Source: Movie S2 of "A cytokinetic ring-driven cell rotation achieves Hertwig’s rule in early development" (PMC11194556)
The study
The authors film early C. elegans embryos (and mouse zygotes) mounted under different degrees of compression, and test which forces set the direction in which a cell divides relative to its shape.

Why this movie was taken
It is the basic description of a compressed two-cell embryo, with no gene perturbed, as the anterior cell (AB) divides next to the posterior cell (P1) inside the eggshell. Compression gives AB a long and a short axis in the DV-LR plane. GFP::tubulin (cyan) marks the mitotic spindle; Lifeact::mKate2 (magenta) marks F-actin at the cell cortex. Spinning-disc stacks (25 µm deep, 1 µm steps) are shown as maximum projections. Left panels: DV-LR plane (LR, the imaging depth, runs horizontally and is interpolated, so less sharp). Right panels: AP-DV plane. Top: tubulin alone, inverted (dark is bright). Bottom: both channels merged. Clock runs 00:00 to 04:32 (mm:ss), 30 frames, about 9 s apart. Scale bar 10 µm.

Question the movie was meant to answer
How is the spindle of the AB cell oriented relative to the cell's long and short axes during division, does this change, and what does the cortex do meanwhile?

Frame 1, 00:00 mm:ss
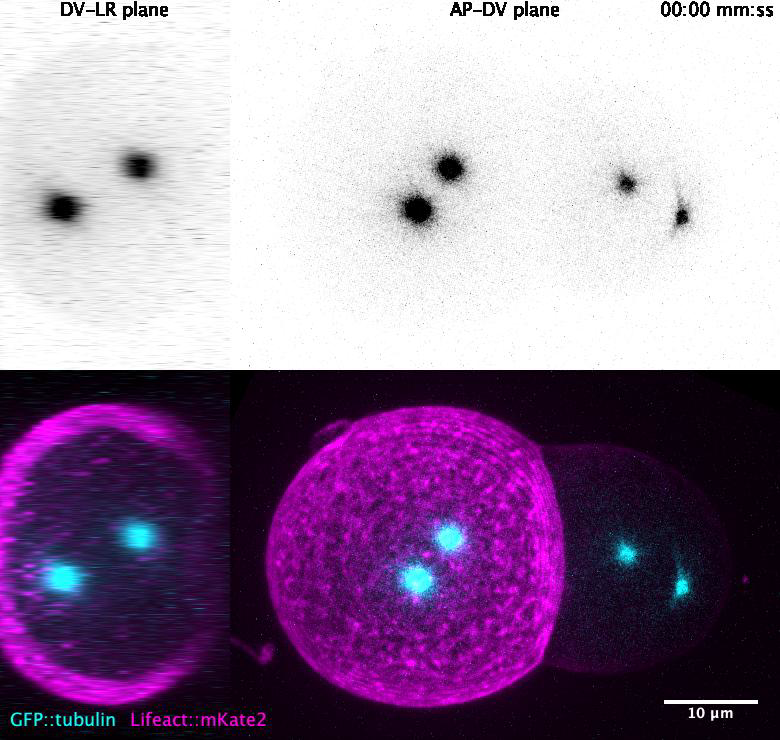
This compressed two-cell embryo holds two unequal sisters: the larger AB cell in front and the germline precursor P1 behind, pressed together inside the eggshell. Each cell divides on a microtubule spindle organised by two centrosomes. Astral microtubules carry forces between the spindle and the cortex, while actomyosin shapes the cortex and later cuts the cell in two. Spindles often align with a cell's long axis, but cortical flows and contact with neighbours can also turn them. Compression leaves AB shorter along LR than along DV, so the movie can ask whether its spindle starts on the long axis or must turn to reach it.

AB is probably in late prophase: two large, tubulin-rich centrosomes sit about 10 µm apart, with no spindle fibres yet between them. Their axis lies closer to LR, roughly 30° from it in the DV-LR view, so AB is not set up along its long axis. P1 lags, as is usual at this stage, with smaller centrosomes already lying mainly along AP, the posterior one drawn out near the cortex. F-actin forms a dense, patchy meshwork over AB and is much sparser on P1; the fading on AB's far side is probably signal loss with depth. No furrow has formed.

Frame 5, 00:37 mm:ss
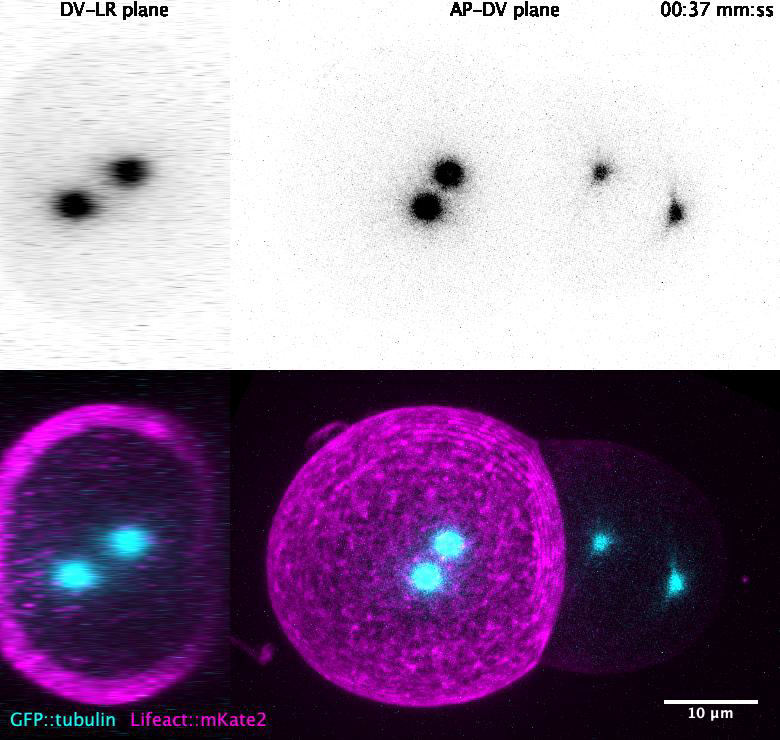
AB is probably passing through nuclear envelope breakdown and starting to assemble its spindle. Its two centrosomes have drawn steadily together, from about 10 to 7 µm apart, and a faint tubulin haze now bridges them in the DV-LR view. In C. elegans embryos the poles commonly move inward when the nucleus that held them apart collapses and microtubules capture the chromosomes. That is my inference here, because neither envelope nor chromosomes are labelled. Their axis has barely turned and still lies about 30° from LR, so the poles are shortening along their original line without yet seeking the long axis.

P1 remains behind: its anterior centrosome has moved toward AB, widening the projected gap from about 7 to 9 µm. This could be true separation around an intact nucleus, or rotation of a tilted centrosome pair into the imaging plane.

AB's patchy F-actin meshwork and outline are largely unchanged, with no furrow, so pole convergence occurs without visible cortical reshaping.

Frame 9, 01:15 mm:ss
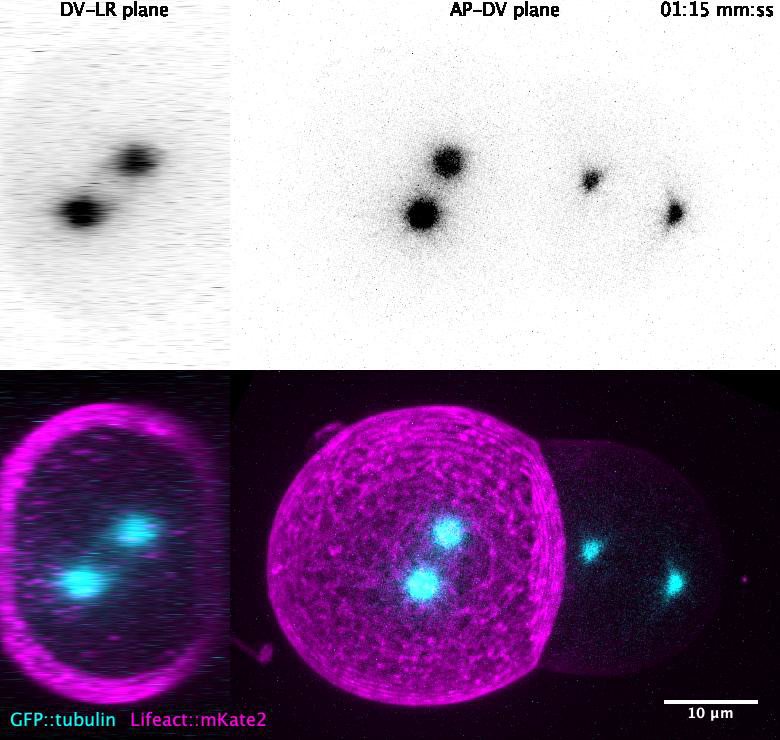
AB's spindle has begun to lengthen and turn toward the cell's long axis. The poles pass from converging to separating, growing from about 7 to 8 µm apart in the DV-LR view, while their axis tilts steadily from about 30° to nearly 45° from LR. Nearly all the gain is along DV, with the poles moving in opposite directions and their LR spacing almost constant. The short LR dimension may limit lengthening, while astral microtubules pulled by cortical dynein could favour DV; the movie does not yet separate these. Without labelled chromosomes, this could be late spindle assembly, metaphase or the start of anaphase.

In P1, the anterior centrosome continues toward AB, bringing the pair slightly closer to AP.

AB's F-actin looks somewhat more like a connected network, but without a clear directed flow, furrow or change of outline; the concentric arcs near its rim probably reflect optical slicing. The turn therefore starts before overt cortical reshaping.

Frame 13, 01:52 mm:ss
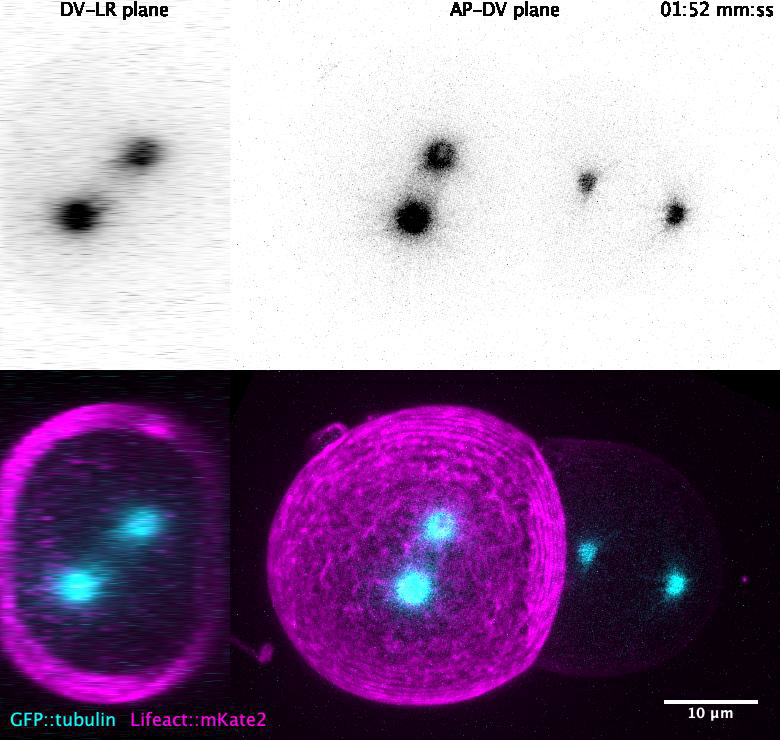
AB's cortex begins to stream as a whole, while its spindle lengthens without turning. From about 01:34 the F-actin mesh on AB's objective-facing side moves along DV, away from the polar body side, first at about 2 and then about 6 µm per minute by 01:52. This is the direction in which that face would move if AB began rolling about the AP axis in the sense of its spindle's turn, but the poles do not follow yet: their axis holds near 45° from LR, so the earlier turn has stalled. That earlier turn ran while the cortex was still, so it probably had another driver, such as astral pulling.

The poles move from about 8 to a little over 9 µm apart in three dimensions, no faster than before, and the tubulin haze between them persists. This could be late metaphase or the very start of anaphase. LR and DV spacing both grow, so the short LR dimension is not yet limiting. The pole farther from the objective opens into a ring-like, less compact tubulin mass, as centrosomes do when pulled on in other C. elegans divisions.

The whole spindle shifts about 1 µm away from P1 inside an unmoved outline. AB's F-actin loses many bright patches and becomes a finer, more filamentous mesh, probably an early anaphase remodelling; no furrow is visible. P1's poles barely move.

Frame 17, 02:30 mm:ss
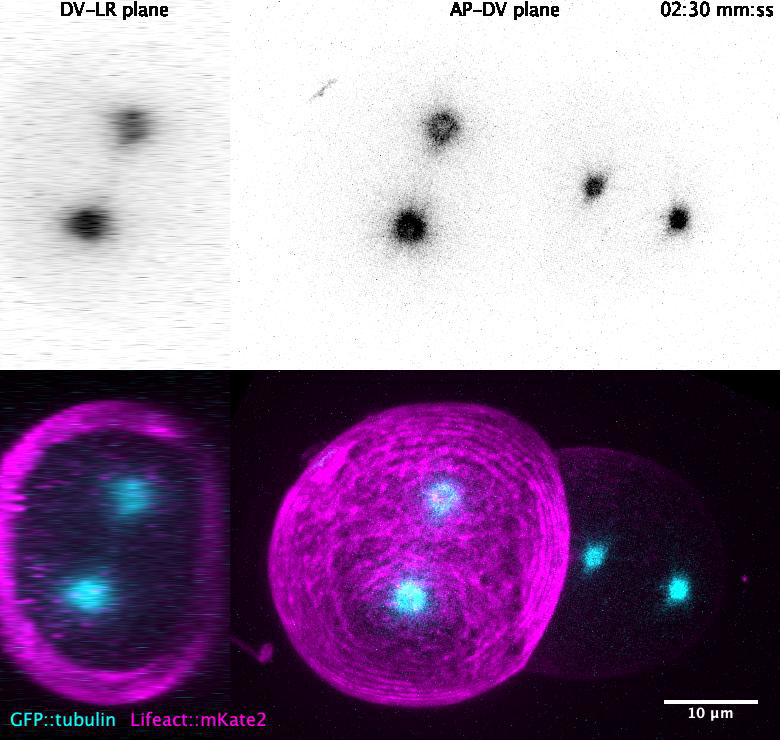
AB's cortex now rolls strongly about the AP axis, and the spindle turns with it toward the long axis, so the stall near 45° was temporary. F-actin on the objective-facing side sweeps along DV away from the polar body side, rising from about 9 to about 16 µm per minute at 02:11-02:21. The axis swings to about 65° from LR in the same sense: the deep pole moves toward the objective side, the near pole inward. P1's faint cortex appears to move the same way, so this is probably a rotation of both cells' surfaces inside a stationary embryo outline. Because the cortex moved first and the spindle followed, cortical drag on the cell interior is a good candidate for the torque; astral pulling may add to it. In one-cell embryos compression similarly induces rotational actomyosin flow, up to 23 µm per minute [PMC6803361].

The poles separate from about 9 to 11 µm in three dimensions. The tubulin haze between them fades from about 02:11, while the deep aster dims and becomes ring-like at an almost unchanged depth, so loosening rather than depth explains it. Anaphase is probably under way.

AB's objective-facing F-actin brightens into streaks, partly because denser cortex is carried in from the flank, and stays thinner over the nearer aster. It also concentrates beneath what is probably a polar body. The AB-P1 contact begins to slant, but no furrow is evident.

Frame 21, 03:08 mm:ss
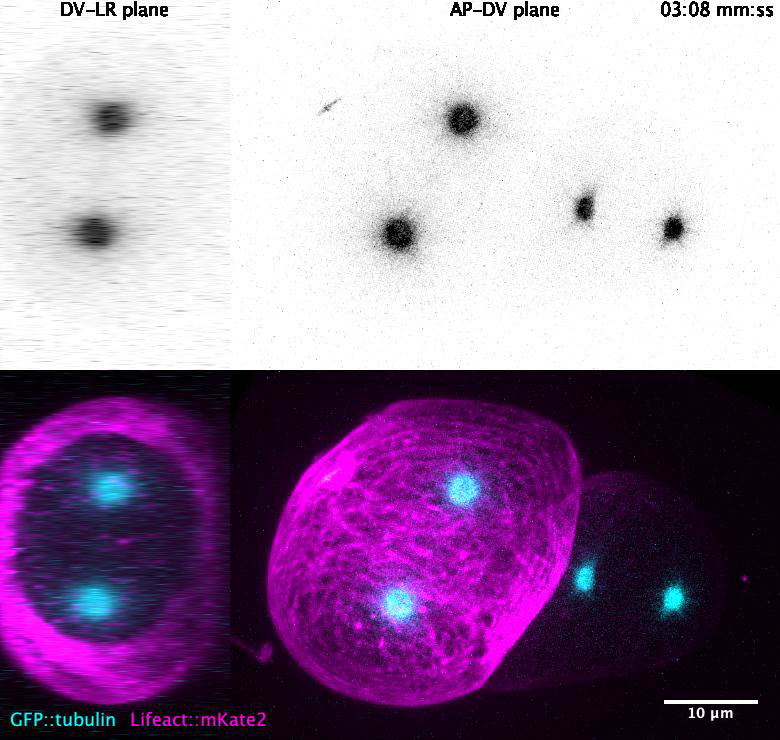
AB's spindle nearly finishes its turn onto the long axis as the cortical rotation dies away. The axis reaches just over 80° from LR in the DV-LR view, mostly in the first 20 s, while the DV streaming of AB's cortex falls from about 12 to about 3 µm per minute. Turn and flow therefore fade together, which fits the cortex carrying the spindle, although astral torque would also fade near the long axis. Anaphase continues, with the poles separating from about 11 to 14 µm in three dimensions.

A second rotation then gathers pace in the AP-DV plane. One pole moves toward P1's side and the other away, tilting the spindle from about 18° to 30° off DV, and the cortex of AB's two halves begins to slide in opposite AP directions. Such counter-rotating actomyosin flow is known in AB and drives its spindle skew in other work [PMC7394549], so it is a plausible driver here. AB itself skews: its leading end bulges over P1, the contact slants strongly, and P1 slides toward the opposite side. In normal embryos this skew positions dorsal ABp; that fate is only inferred here.

F-actin intensifies along the slanted contact, while streaks cross between the poles toward the polar body, probably an assembling contractile equator. AB's flanks flatten there without clear ingression. The formerly ring-like aster looks fuller, which may reflect both recovery and its move nearer the objective.

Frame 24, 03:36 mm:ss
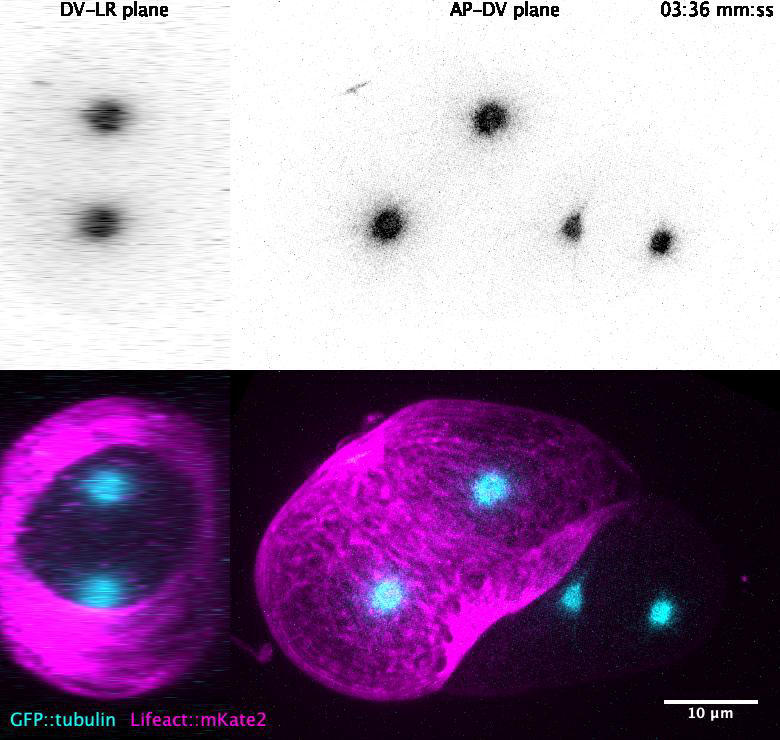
AB completes its turn onto the long axis as anaphase gives way to early cytokinesis. The spindle reaches nearly 90° from LR in the DV-LR view, while the AP-DV skew continues at an almost constant rate, from about 30° to 44° off DV. The poles separate from about 14 to nearly 16 µm, but all the gain is along AP and their DV spacing falls slightly. AB stretches along the same diagonal, its leading lobe advancing several micrometres over P1, so spindle and cell shape now reorient together.

F-actin builds up most strongly at the P1 contact, midway between the poles, with a weaker patch opposite, near the polar body. These are probably two sides of the contractile ring. The contact becomes concave toward AB there, probably the first ingression, though P1 pushing in could add to it; the other flank barely indents.

P1's poles keep their spacing but shift about 2 µm along DV and slightly toward AB, consistent with P1 being displaced as AB slides over it.

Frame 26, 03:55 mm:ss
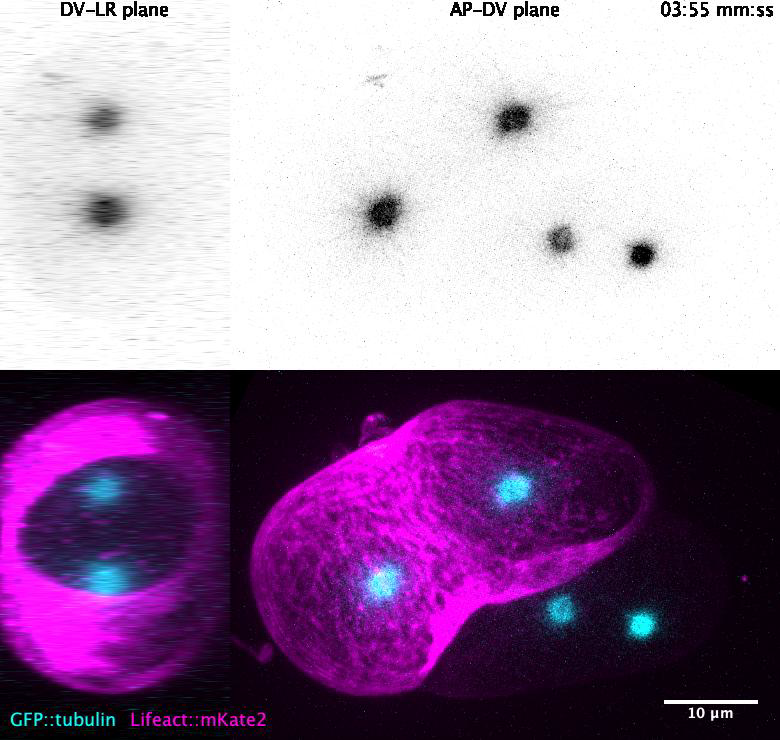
AB is now clearly in cytokinesis: both flanks indent between the spindle poles, the previously flat side near the polar body included, and F-actin joins the two sites in a broad band of streaks. This supports reading the earlier patches as parts of one contractile ring. F-actin thins over the leading lobe as the band strengthens, which could reflect flow toward the equator or local disassembly.

The poles separate from about 16 to nearly 18 µm and remain level along LR, so the turn onto the long axis holds. The second rotation continues at 5-6° per frame, from about 43° to 54° off DV. DV spacing falls by more than 1 µm while AP spacing grows by more than 3 µm, as the leading lobe slides farther over P1. Eggshell confinement probably helps redirect the elongating cell.

P1's poles draw together from about 9.6 to 8.9 µm, and its anterior centrosome loses its tail and rounds up. This resembles AB's earlier pole convergence, so P1 may be nearing nuclear envelope breakdown, though a tilt in depth could contribute.

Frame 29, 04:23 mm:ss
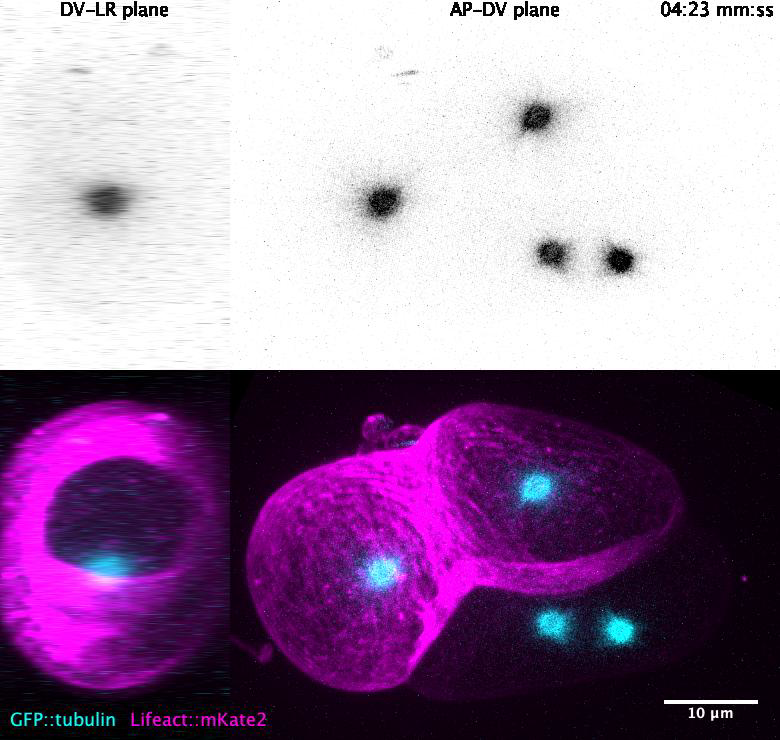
AB's contractile ring is now closing, while its second rotation slows. The waist between the polar body and P1 narrows from roughly 19 to 15 µm, and the F-actin-poor opening in the DV-LR view shrinks from its objective-facing edge (nearly 3 µm) and its P1-facing edge (about 2 µm), with little movement beside the polar body. Depth loss hides the far edge, and brightening of the band may exaggerate the near one. F-actin compacts at the waist into a sharper band, with streaks running along it, as when cortical flow or ring tension aligns filaments.

AB's poles separate from nearly 18 to about 19 µm and tilt from about 54° to 61° off DV. The leading pole advances with its lobe over P1, while the other barely moves along AP; eggshell confinement probably favours this direction. The leading aster vanishes from the DV-LR view probably because it leaves that slab, so LR alignment is no longer measurable.

P1's poles converge further, to about 7 µm, and its anterior centrosome brightens with haze between them, strengthening the case for nuclear envelope breakdown.

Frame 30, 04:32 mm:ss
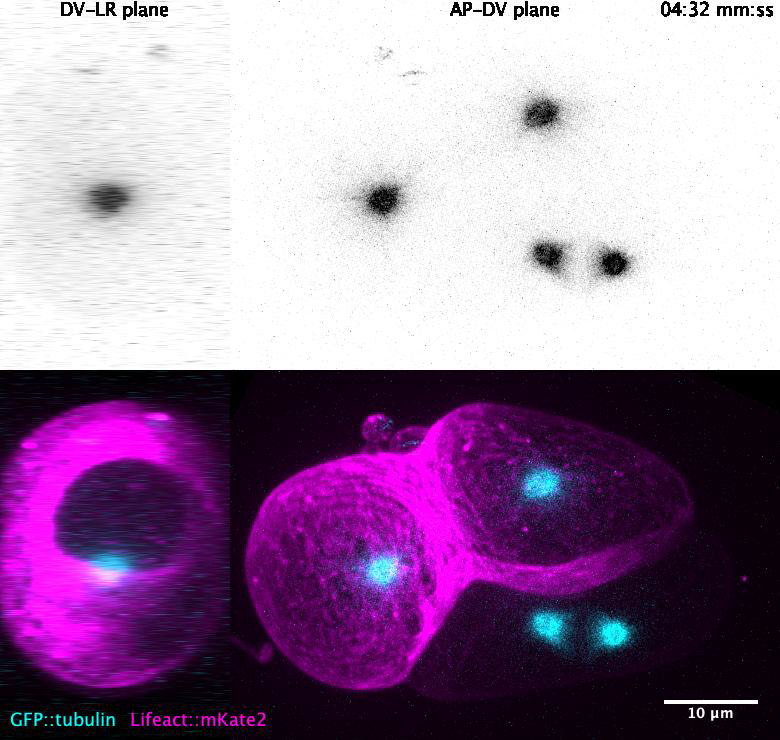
AB's second rotation has stopped at the end of the movie, while its division continues. The spindle stays about 62° off DV as the poles separate slightly further, to nearly 20 µm, and the leading lobe advances another micrometre over P1. AB's ring is still open: its objective-facing edge moves inward by about 1 µm and its P1-facing edge by somewhat less, both more than the edge toward the polar body. This supports uneven closure, although the deep edge remains too faint to compare reliably.

P1's poles are still converging, to about 6.7 µm, and tubulin haze now fills much of the gap, so P1 is probably at nuclear envelope breakdown and beginning spindle assembly, about four minutes behind AB.

Overall, AB's spindle started nearer its short axis and turned in two phases: a first part with a still cortex, then a faster part during probable anaphase, after the cortex had begun rolling in the same sense. It reached the long axis mostly before visible furrowing. The ring then closed as the whole cell skewed. The order favours the cortex as a driver of the second phase, but separating it from astral pulling and confinement would need perturbations.

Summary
Astral microtubules link AB's spindle poles to the cortex, while actomyosin shapes the cell and later divides it. Without labelled chromosomes, mitotic stages are inferred. At 00:00 AB's two centrosomes lay about 10 µm apart, closer to the short LR axis. They drew together until about 00:37, probably at nuclear envelope breakdown. The spindle then lengthened and turned while the cortex was still, and stalled near 45° (01:15–01:52). From about 01:34 AB's cortex began to roll about the AP axis, peaking near 16 µm per minute at 02:11–02:21, with P1's surface apparently moving the same way. The spindle followed, swinging to just over 80° from LR by 02:49–03:08, probably during anaphase, as the flow faded. F-actin changed from patches to a finer mesh, then to streaks from about 02:20. By 03:36 F-actin had gathered on opposite sides of AB's middle, and by 03:55 both flanks indented. The ring was still open at 04:32. Meanwhile AB's halves slid in opposite directions as it skewed over P1, and its spindle tilted in the AP-DV plane from about 18° (02:30) to about 62° off DV, reaching nearly 20 µm. P1 ran about four minutes behind, with its poles converging from about 03:50.

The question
AB's spindle does not start on the long axis. In the DV-LR view its axis lies about 30° from LR at 00:00, about 43° at 01:15 and still at 01:52, just over 80° at 03:08 and close to 90° at 03:55, so it rotates from near the short axis onto the long DV axis, mostly before visible furrowing. The cortex takes part: a directed rotational flow, in the same sense as the spindle's turn, begins shortly before the fast phase, accompanies it and fades as it ends. The first turn, from about 30° to 45°, happens without such flow and so needs another driver, probably astral pulling. This one unperturbed embryo shows timing, not cause. In a companion movie from the same study, an embryo with LIN-5 (the link for astral pulling) inactivated still turns its spindle rapidly onto the long axis, one with impaired myosin (nmy-2(ts)) turns slowly and only part way, and one with both defects stays on the short axis. With one embryo each, this suggests that myosin-driven flow and astral pulling both contribute, flow giving the fast, complete turn.

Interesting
1. The rolling cortex probably includes P1, which is not yet dividing. AB's ring could drag its neighbour, or both surfaces could be driven together. In compressed one-cell embryos rotational flow grows with compression [PMC6803361]. AB's motion is certain, P1's moderately so, because its reporter is faint. Test: inactivate myosin in AB alone, or vary compression and measure both cells.

2. AB's second rotation, in the AP-DV plane, outlasts the first and accompanies its slide over P1. Counter-rotating cortical flow, known to skew AB's spindle [PMC7394549], fits the opposite motion of AB's halves; spindle elongation or eggshell confinement could add to it. The rotation is certain, its cause is not. Test: inactivate myosin acutely once the first turn is over, cut the spindle by laser, or remove the eggshell.

3. AB's ring closes from its objective-facing and P1-facing sides, with little movement beside the polar body, as if its contractility or anchoring were uneven. Confidence is low to moderate, because the deep edge is faint. Test: image from opposite sides or by light sheet, and deplete anillin or septins, which are needed for asymmetric closure in the zygote.

